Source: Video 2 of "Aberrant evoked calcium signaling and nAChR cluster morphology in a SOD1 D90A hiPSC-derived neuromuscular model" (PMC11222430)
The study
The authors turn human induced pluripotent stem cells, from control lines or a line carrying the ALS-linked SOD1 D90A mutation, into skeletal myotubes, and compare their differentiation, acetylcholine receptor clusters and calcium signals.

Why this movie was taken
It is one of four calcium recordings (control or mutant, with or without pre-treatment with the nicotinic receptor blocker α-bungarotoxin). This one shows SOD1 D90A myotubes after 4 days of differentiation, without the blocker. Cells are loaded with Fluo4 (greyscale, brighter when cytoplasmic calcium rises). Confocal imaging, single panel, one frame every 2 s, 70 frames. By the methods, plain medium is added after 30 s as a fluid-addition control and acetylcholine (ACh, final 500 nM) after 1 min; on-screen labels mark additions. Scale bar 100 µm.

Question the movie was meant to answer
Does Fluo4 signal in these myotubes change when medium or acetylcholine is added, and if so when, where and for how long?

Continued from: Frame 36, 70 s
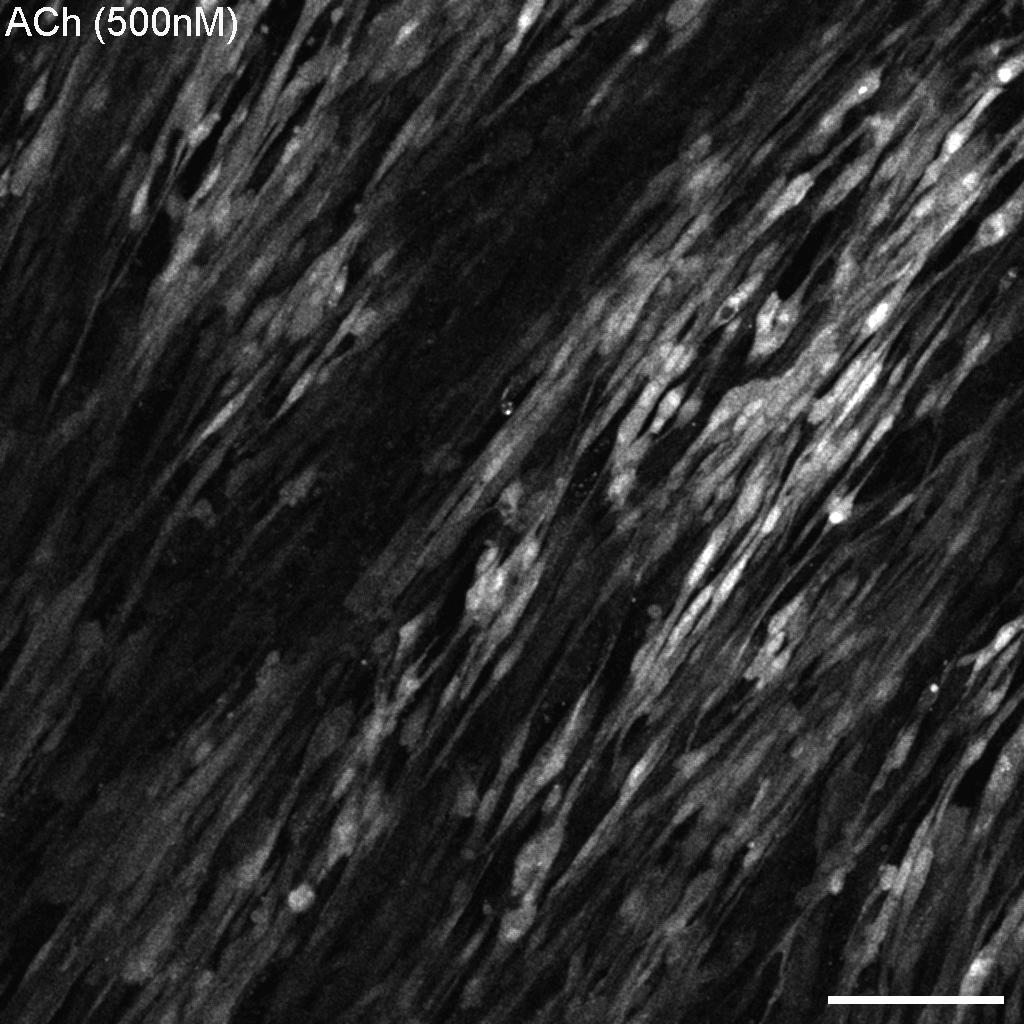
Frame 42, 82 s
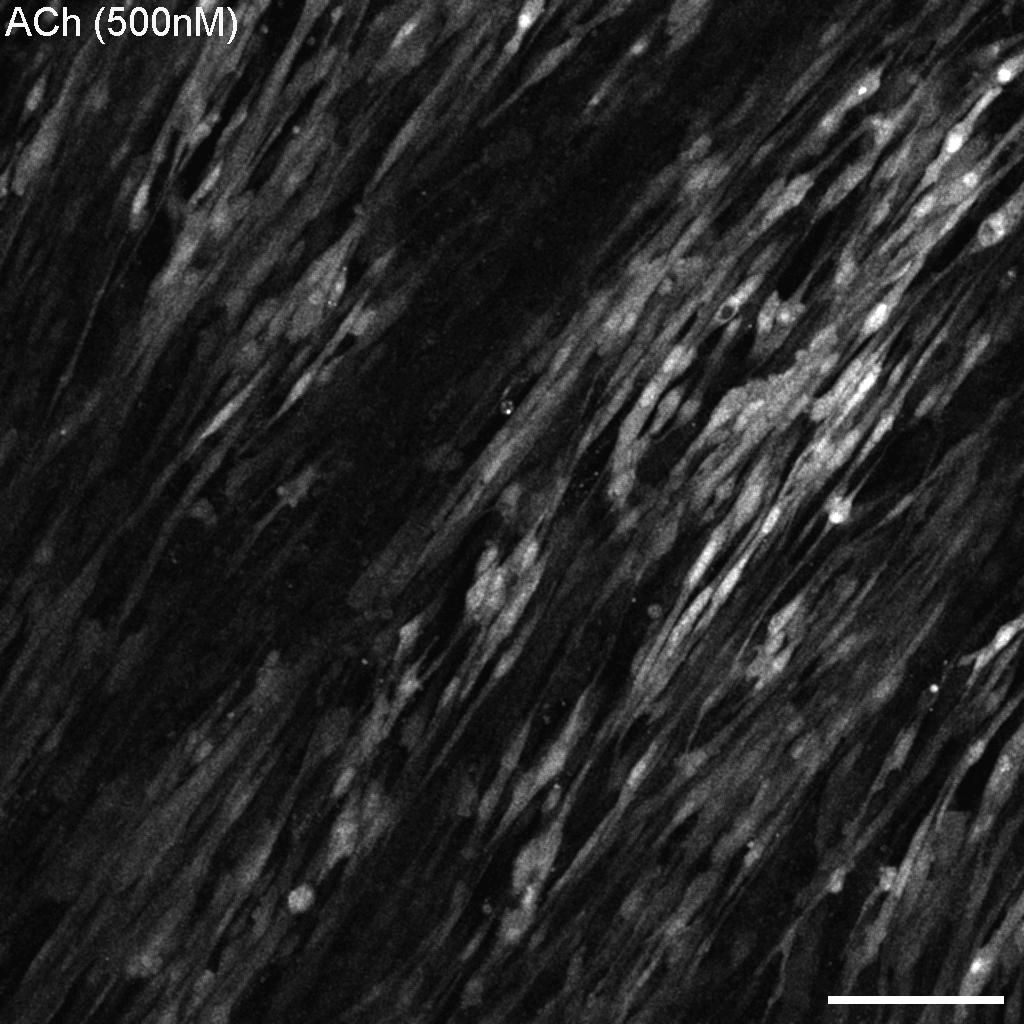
The muscle sheet keeps clearing its ACh-evoked calcium, and the decline stays slow: about two thirds of the rise is still present at 82 s, more than 20 s after it began. No second wave or regular oscillation appears. A single brief pulse of store release would probably have been pumped away sooner, so some supply likely continues, although weak pumping in immature cells would look similar. Besides desensitisation, any acetylcholinesterase on these cells could be lowering the ACh they sense. A pale, broad cell left of the central group had hardly joined the shared rise; it brightens at 74–76 s and is nearly back down by 82 s. It responds late and alone, so a cell's own readiness to release calcium matters as well as the shared ACh.

The broad fibre of the right-hand bundle now changes shape. Its upper edge, smooth at 70 s, develops small rounded bulges from about 74 s that are larger by 82 s, and the nearby lobed cell pushes out a similar rounded lobe while its body dims. The fibres are no longer sliding much and the field is still, so focus or drift is an unlikely cause. These look like membrane blebs. In other cells blebs depend on actomyosin (PMC7588466), so pressure from a contracting cortex is plausible here, but calcium-driven loosening of the cortex or osmotic swelling could also do it.

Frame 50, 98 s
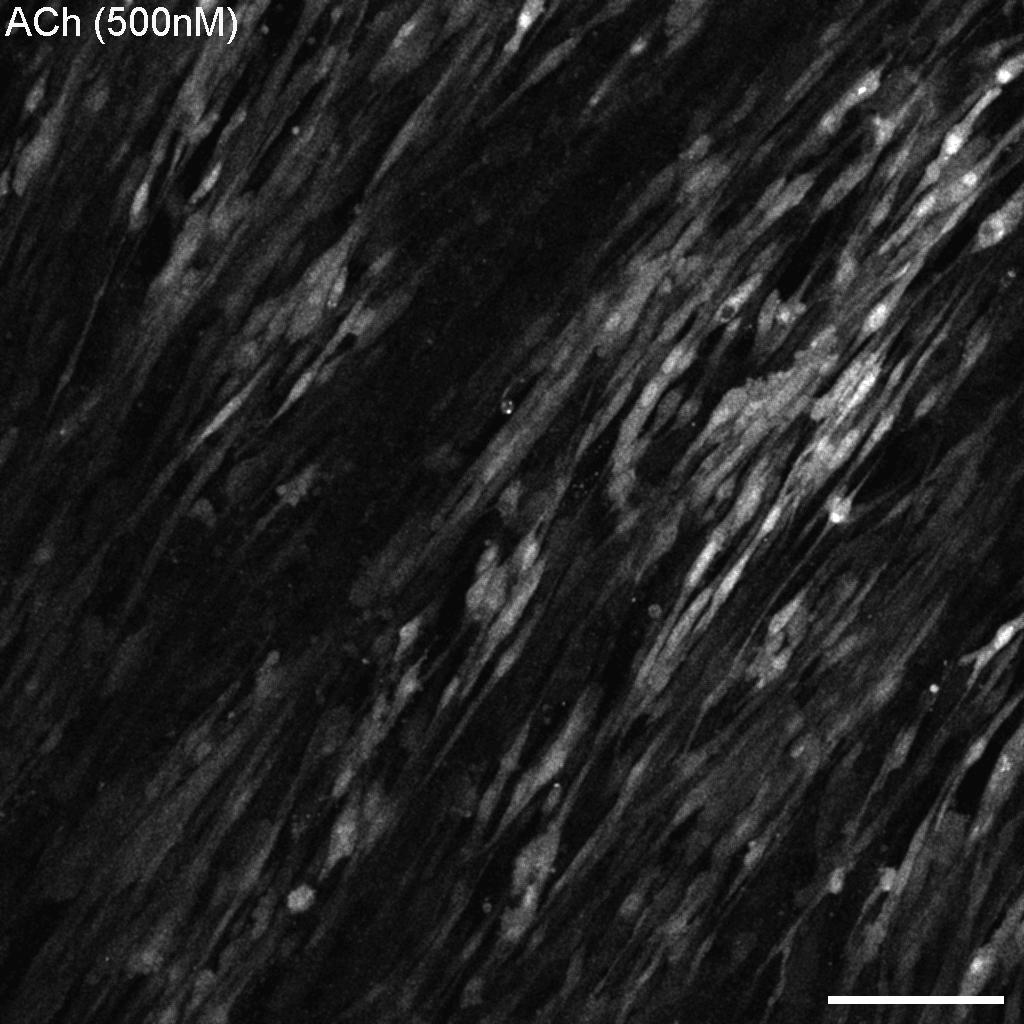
The muscle sheet is still clearing its ACh-evoked calcium, and the fall remains slow and shared. About half of the rise has gone by 98 s, almost 40 s after it began, yet the broad fibre and long myotubes of the right-hand bundle are clearly bright. So long a tail makes a single brief store release less likely as the whole explanation. Pumps probably work against a small continuing leak or entry, perhaps through receptors that have not fully desensitised, although weak SERCA activity would look similar. Two short spindle cells beside the broad fibre again fade more than the fibre does.

The broad fibre's bulges keep growing and now form a row of rounded beads along its upper edge. They enlarge as calcium falls, so they follow the calcium rise with a delay, as cortical contraction or swelling might. A few pale cells in the left half brighten slightly one at a time, at about 84 and 92 s, then fade over several seconds. The cells that fired before ACh do not fire again, including the repetitive one, whose signal just declines. Partly emptied stores or inactivated voltage sensors could suppress such events, but the raised Fluo4 could also hide small ones.

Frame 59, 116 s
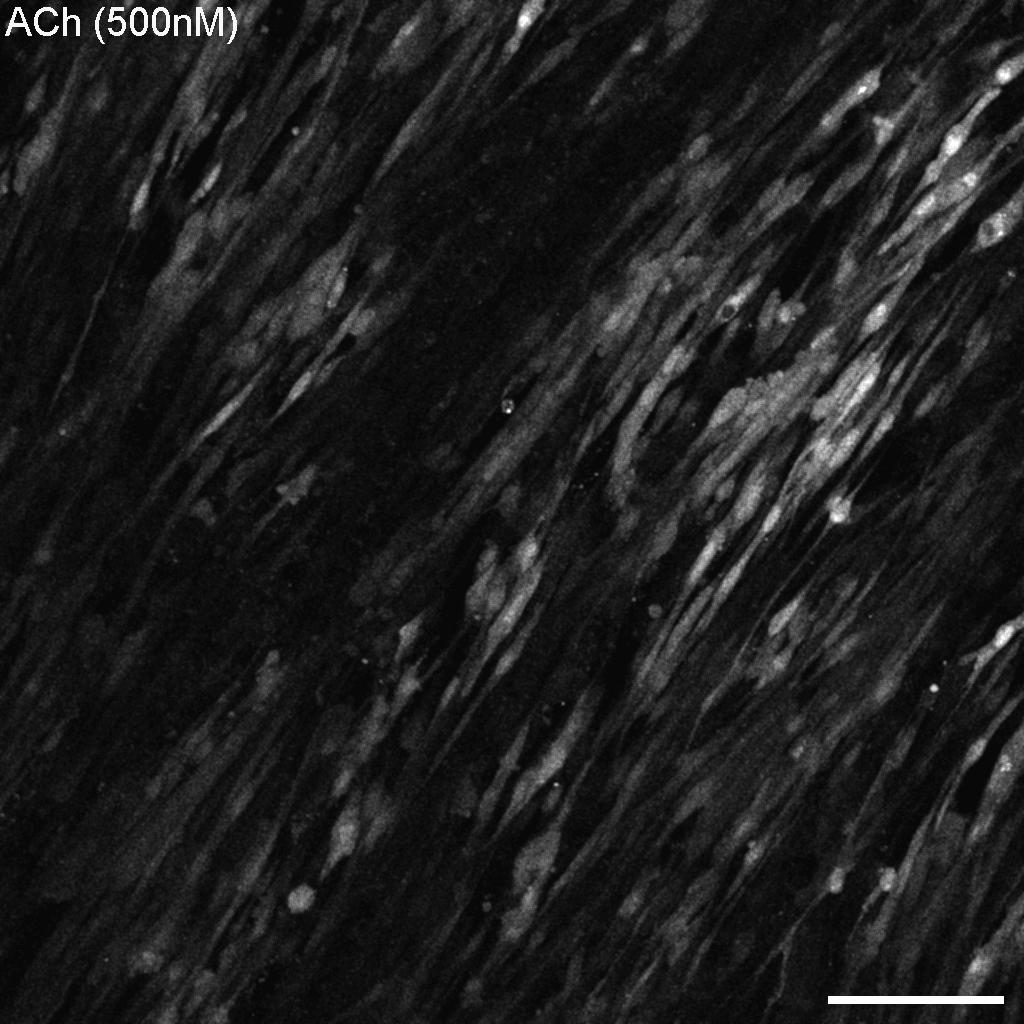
The muscle sheet is still clearing its ACh-evoked calcium, by a slow, shared decline without steps. Over these eighteen seconds the remaining signal falls from about half to about a third of the rise, including in the thin fibres at the lower end of the right-hand bundle, yet the broad fibre and its bright neighbours remain well lit about 55 s after the rise. This supports slow removal against some remaining calcium supply, with no sign of a second shared release. Dye buffering can itself prolong the tail, and bleaching may account for part of the fall.

Only isolated events break the decline: the side of one spindle cell at the right edge of the bundle brightens for about 4 s at 106–108 s, much as single cells did before ACh but more weakly. The beads along the broad fibre's upper edge stop growing at about 106 s and persist, and the parts of fibres that slid after ACh remain largely displaced. The contractile or cortical change therefore outlasts the calcium peak, either because the remaining calcium still holds some tension or because the cells relax slowly.

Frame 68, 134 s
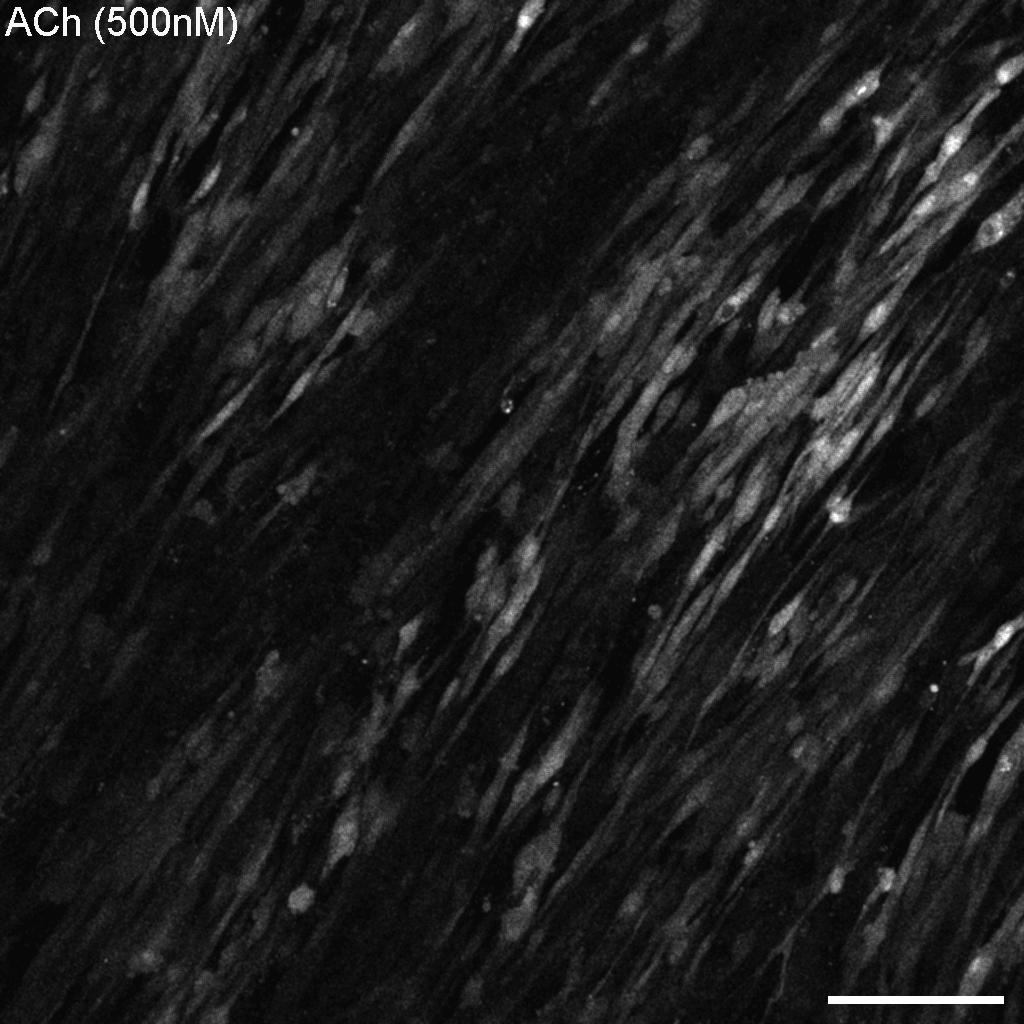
The muscle sheet keeps slowly clearing its ACh-evoked calcium, and the response has not visibly finished almost 75 s after it began. Over these eighteen seconds Fluo4 falls only slightly, from about a third to just over a quarter of the rise, a little more clearly in the curved fibre beside the broad one and in the thin fibres of the lower half, while the core of the right-hand bundle stays well lit. No second shared rise appears, but single-cell activity has not stopped: one cell in the upper-left bundle nearly doubles its signal at 126–128 s and fades by 132 s, and a thin process below the right-hand bundle brightens at 128 s. Their neighbours do not follow, so these resemble the events seen before ACh, and at least some stores or entry pathways remain usable.

The tail fits pumps working against a small remaining calcium supply, but weak pumping or dye buffering would look similar, and bleaching could explain part of so small a fall. Without a washout, the movie cannot show whether the tail needs ACh to stay bound. The beads on the broad fibre persist but no longer grow, and the fibres make no new movement.

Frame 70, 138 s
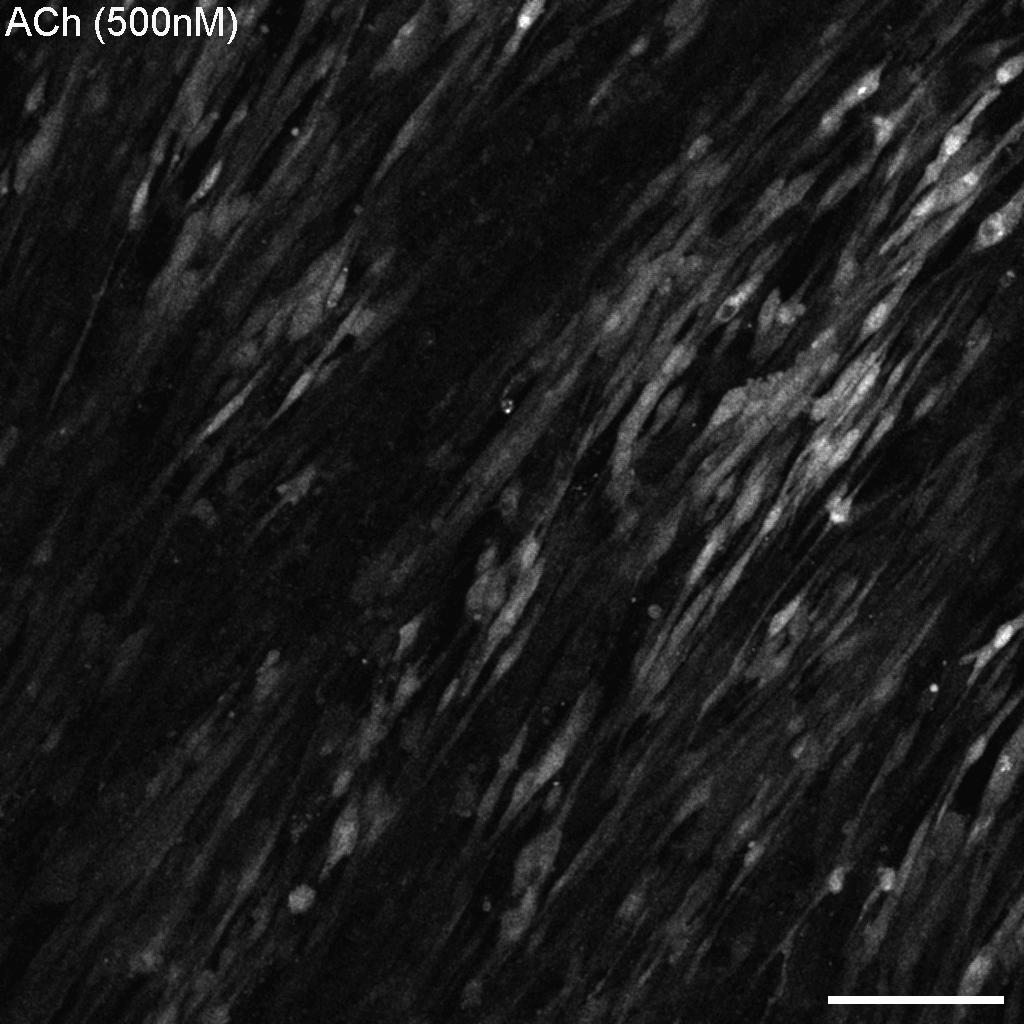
The muscle sheet does not visibly change over these last four seconds: Fluo4 stays raised in the core of the right-hand bundle, no cell fires a clear new transient, and no fibre moves. The beads on the broad fibre's upper edge are still present.

The recording therefore ends with the ACh response incomplete, almost 80 s after it began, with about a quarter of the average rise left. These cells gave only scattered, probably spontaneous single-cell transients in plain medium, then a shared rise within about 2–4 s of the ACh label, followed by slow clearance, a small lasting movement of some fibres and beading of the broad one. That pattern fits working acetylcholine receptors coupled to calcium entry or release, and probably to some contractile activity. Nicotinic receptors cannot be assumed to do it all, because the companion toxin-treated mutant culture also responds to ACh. The untreated control culture rises too, and whether SOD1 D90A alters the size or length of the response needs replicate, normalised traces.

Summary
Acetylcholine opens receptor channels on muscle cells. The resulting depolarisation can trigger calcium release from the sarcoplasmic reticulum, while pumps return calcium to stores or expel it. Fluo4 reports the cytoplasmic balance, but not which source supplies the calcium.

Over 0–58 s, this sheet of aligned myotubes and short spindle cells stayed mostly at rest, with brief rises in scattered single cells before and after plain medium (label from 28 s). One spindle cell fired four times (4, 24, 34 and 46 s); the strongest single event, in another, peaked at 40 s and had dropped sharply by 42 s. The ACh label appeared at 58 s without a shared response. Calcium then rose from 60 s and across most of the sheet by 62 s, to more than twice the resting signal. It peaked at 62–64 s and declined slowly, with about half the rise left at 96–98 s and a quarter at 138 s. Some fibres slid by up to about 4 µm along their length by 66 s, and from 74 s the broad fibre grew rounded bulges along its upper edge. Continued entry, slow pumping or dye buffering could explain the calcium tail.

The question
Yes for acetylcholine; medium caused no shared change. The movie answers "when" and "where" clearly, but "for how long" only partly.

From 28 to 56 s, scattered cells fired as they had before medium, so a small effect on single cells cannot be excluded. The ACh response appeared at 60 s and covered most of the sheet by 62 s, in long and short cells alike, strongest in the central and right-hand bundles. The lower half lit first probably because the scan caught the rise partway down the frame. Comparing 54 s with 64 s shows the response best. It was still incomplete at 138 s, so its full duration is unknown. The companion toxin-treated mutant culture also rises after ACh, so this response cannot be called purely nicotinic: block may have been incomplete, or muscarinic receptors may contribute. The untreated control rises too; any SOD1 D90A effect needs replicate, normalised traces.

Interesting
1. Single cells fired before ACh without lighting up their neighbours, one of them repeatedly. After ACh such events were fewer and weaker but did not stop, for example in a pale late responder at 74–76 s and an upper-left cell at 126 s. Spontaneous firing is likely; partial suppression by emptied stores is only a guess, since raised Fluo4 could hide small events. Longer baselines, calcium-free medium and ryanodine receptor block would test source and suppression.

2. Neighbouring cells cleared calcium at different rates: some short cells faded while the broad fibre stayed bright. The difference is fairly certain; its cause, perhaps maturity, pump level or receptor desensitisation, is not. Per-cell decay fits, ACh washout, SERCA inhibition and later staining for myosin and SERCA could separate these.

3. The sheet changed shape after ACh. Fibre stretches slid in opposite directions within about 6 s and mostly stayed displaced, then the broad fibre's upper edge, smooth at 64 s, became beaded from 74 s until about 106 s and stayed so. The changes are fairly certain, because the field itself held still. Weak sustained contraction and blebbing are the likeliest readings; osmotic swelling or cortical loosening are alternatives. Membrane-dye z-stacks, with and without a myosin inhibitor and with a medium control of equal osmolarity, would test them.

